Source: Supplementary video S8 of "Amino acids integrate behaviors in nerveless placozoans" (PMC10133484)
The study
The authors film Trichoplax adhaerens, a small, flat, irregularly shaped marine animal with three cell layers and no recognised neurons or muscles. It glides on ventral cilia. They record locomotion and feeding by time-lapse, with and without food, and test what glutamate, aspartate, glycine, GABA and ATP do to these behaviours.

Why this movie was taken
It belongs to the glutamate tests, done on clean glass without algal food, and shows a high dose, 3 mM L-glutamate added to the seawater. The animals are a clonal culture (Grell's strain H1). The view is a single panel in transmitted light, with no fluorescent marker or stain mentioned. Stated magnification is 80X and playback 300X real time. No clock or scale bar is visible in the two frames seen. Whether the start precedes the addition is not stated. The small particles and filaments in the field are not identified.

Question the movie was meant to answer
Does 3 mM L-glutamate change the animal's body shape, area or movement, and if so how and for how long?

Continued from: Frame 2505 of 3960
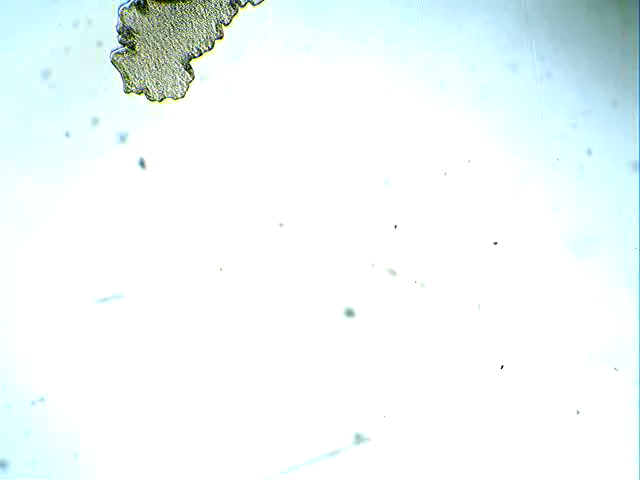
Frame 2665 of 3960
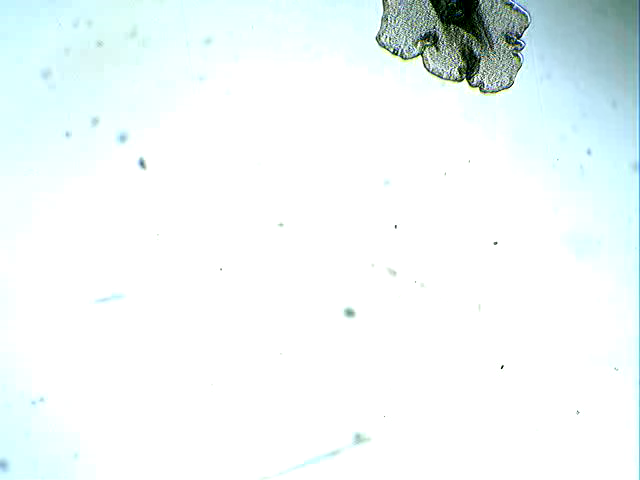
Trichoplax leaves along one stretch of the field edge, returns, slides along it and then gathers into a folded, lobed body. Within about eight minutes all but a sliver has gone, and it stays almost wholly out of view for about four to five minutes. It re-enters near the same place as a thin lobe and glides along the edge as a broad sheet. The glass marks keep their positions throughout these 27 minutes, so cilia of the lower epithelium carried it there, and it is very probably the same animal.

The folding is recent. About five minutes ago the visible sheet was thin and even; pleats then formed near its leading end and thickened into a nearly opaque core that branches into the clefts between thin, granular lobes. Sheets of tissue probably overlap there as the lobes pull toward different headings, though contraction by fiber cells or upper epithelium could also thicken the centre. The returning sheet has broader, smoother rims than the finely scalloped rear lobe that left, so rim puckering is not uniform or steadily increasing. Only faint, blurred marks appear on the vacated glass, with no obvious trail of shed tissue. Similar folding occurred at baseline, and cropping prevents area measurement, so a glutamate effect remains unproven.

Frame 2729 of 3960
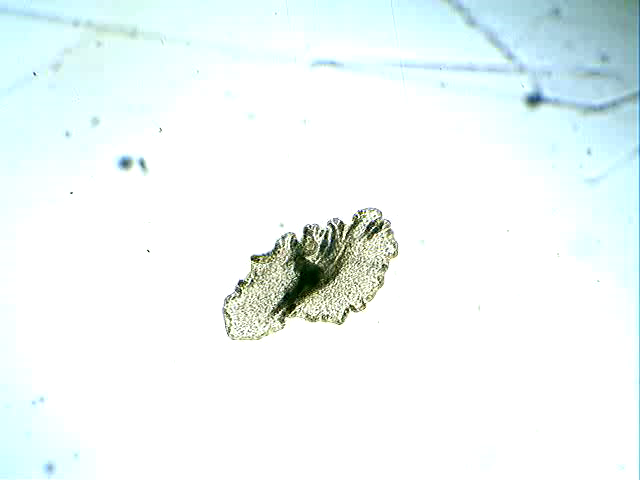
Trichoplax first leaves the field, then is back in the middle, gathered along one long edge while the rest of its body stays spread. In the first six minutes or so the folded body withdraws across the edge, and the glass is empty for a few minutes. The marks on the glass are then replaced, although a few fixed in the optics remain, so the dish was moved or the recording cut. The return to mid-field is therefore not evidence of gliding, and identity is only probable.

The gathered edge is drawn into a fan of radial pleats converging on a nearly opaque fold, which runs across the body between two thin, granular lobes. Epithelial or fiber cells probably shorten this side, or cilia pulling the lobes unequally buckle it. Layered tissue would explain the dark core better than whole-body contraction, since the lobes still pass light. The animal left with a similar dark core, so the fold may have persisted across the break. It is most compact immediately after the break and is already lengthening, so the fan is relaxing rather than forming.

Fine scallops ring most of the rim, so the puckering is back after the smoother lobes seen before. Handling could have triggered it as readily as prolonged 3 mM glutamate. Overlap makes projected area understate the tissue, so a lasting contraction remains unproven.

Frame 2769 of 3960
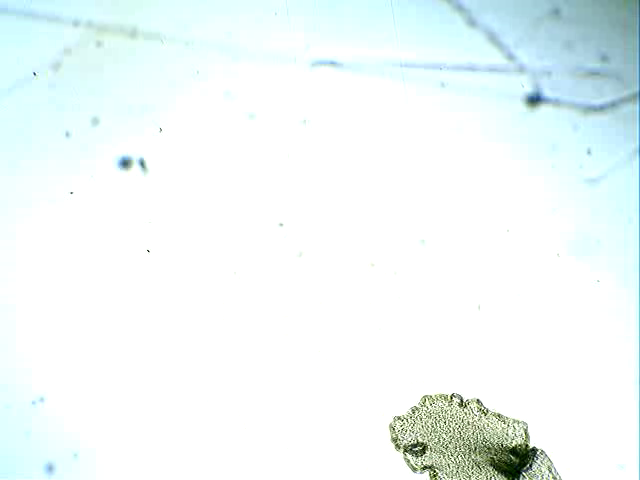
Trichoplax opens most of the pleated edge and glides away. Within the first minute or two the fan of pleats spreads into thin sheet with a broad bend, while the end toward the near field edge advances and the opposite end barely shifts. That end then follows quickly, covering about a body length over the whole 7 to 8 minutes, and the run slows and veers sideways as the body partly leaves view. The glass marks stay fixed, so this is real travel. Lower-epithelial cilia probably pull from one end first, then in a common direction across the plate.

Folding shifts rather than simply disappearing. The opaque fold retreats toward the opposite margin but persists, while on the formerly pleated side a dark-rimmed indentation deepens, then narrows to a small pocket. Unequal traction could buckle the rim, or local contraction could roll it.

So the gathering of the long edge was largely reversible, not a lasting contraction. Locomotion remains vigorous in 3 mM glutamate, though this resembles earlier bursts and does not prove stimulation.

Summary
Trichoplax moves on the cilia of its lower epithelium, while upper epithelial and possibly fiber cells contract and reshape the plate. Times assume about 10 s per frame and exclude recording breaks. At the start (frame 1) the animal is crumpled and nearly opaque. Over about 1.5 hours it unfolds into a thin plate, mostly turning on the spot. The caption "L-Glu added" is on screen by frame 582.

By frame 817 it has pulled itself together and travelled. For the next hours it alternates runs, stalls, reversals and turns (frames 833–2250), leaving and re-entering the field, and its covered area grows by about a third, peaking near frame 1880. Clefts, flaps and pleats form and reopen. After dish moves, when identity is only probable, it still folds, unfolds and makes its fastest runs (frames 2458–2769).

Then it crumples. From about frame 2820 the plate gathers into a dark, folded body and shrinks to less than a third of its peak area (frame 2899). It reopens partly and glides (frames 2940–3010), then crumples again by about frame 3060. It stays so to the end (frame 3956), about 2.5 hours: roughly 8,000 pixels against 18,000–24,000 earlier, about half of it nearly opaque, with spiky, partly raised lobes. It is still alive and changing shape, and it shifts position in the last minutes.

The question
The movie shows a change, but late. For about 6 hours of recorded time after the caption, 3 mM L-glutamate neither stops locomotion nor causes lasting contraction. Then the animal shows a sustained loss of covered area, interrupted by one partial reopening and not recovered when the movie ends. Handling alone fits poorly: the second crumpling begins about 40 minutes after the last dish move, before the next one. Still, the starting animal was equally crumpled without glutamate, only one animal is shown, and no untreated animal is followed as long in this movie, so glutamate is a likely but unproven cause. In a companion clean-glass recording, other untreated animals still moved about after 12 hours.

Stimulated travel is not shown. Baseline here was recovery from folding, and through frame 2250 the animal moved more slowly than a smaller untreated animal filmed at the same magnification. At 0.1 mM, a companion recording shows repeated stop-and-spread cycles with area nearly doubling. Here, before the crumpling, stalls brought only modest spreading (frames 1604, 1880), so no comparable clear series of feeding-like cycles appears. The break at addition hides any immediate response.

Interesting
1. The plate can change heading with little body rotation (frame 1697), and its ends apparently pull against each other during a stall (frame 1681). This could mean ciliary direction is a local, adjustable state that spreads between cells; larger animals are known to be less coordinated (PMC10089153). I am confident of the movements, less of the mechanism. High-speed imaging of ciliary beat direction with traction mapping, with and without receptor blockers, would test it.

2. Waists and clefts that resemble early fission reopened, and an enclosed gap opened at the margin (frames 585, 1521, 1985). Fission may need something beyond mechanical narrowing, such as adhesion or severing. I am confident of the reopening. Membrane-labelled animals followed through folding and true fission would test this.

3. The final crumpling resembles the initial one, came hours after the caption and reversed once (frames 2820–3956). It could be sustained epithelial contraction, loss of adhesion to the glass, or slow deterioration. I am confident it happened, not why. Washing out glutamate, untreated animals filmed and handled alike for the same time, and calcium imaging of the upper epithelium would separate these.

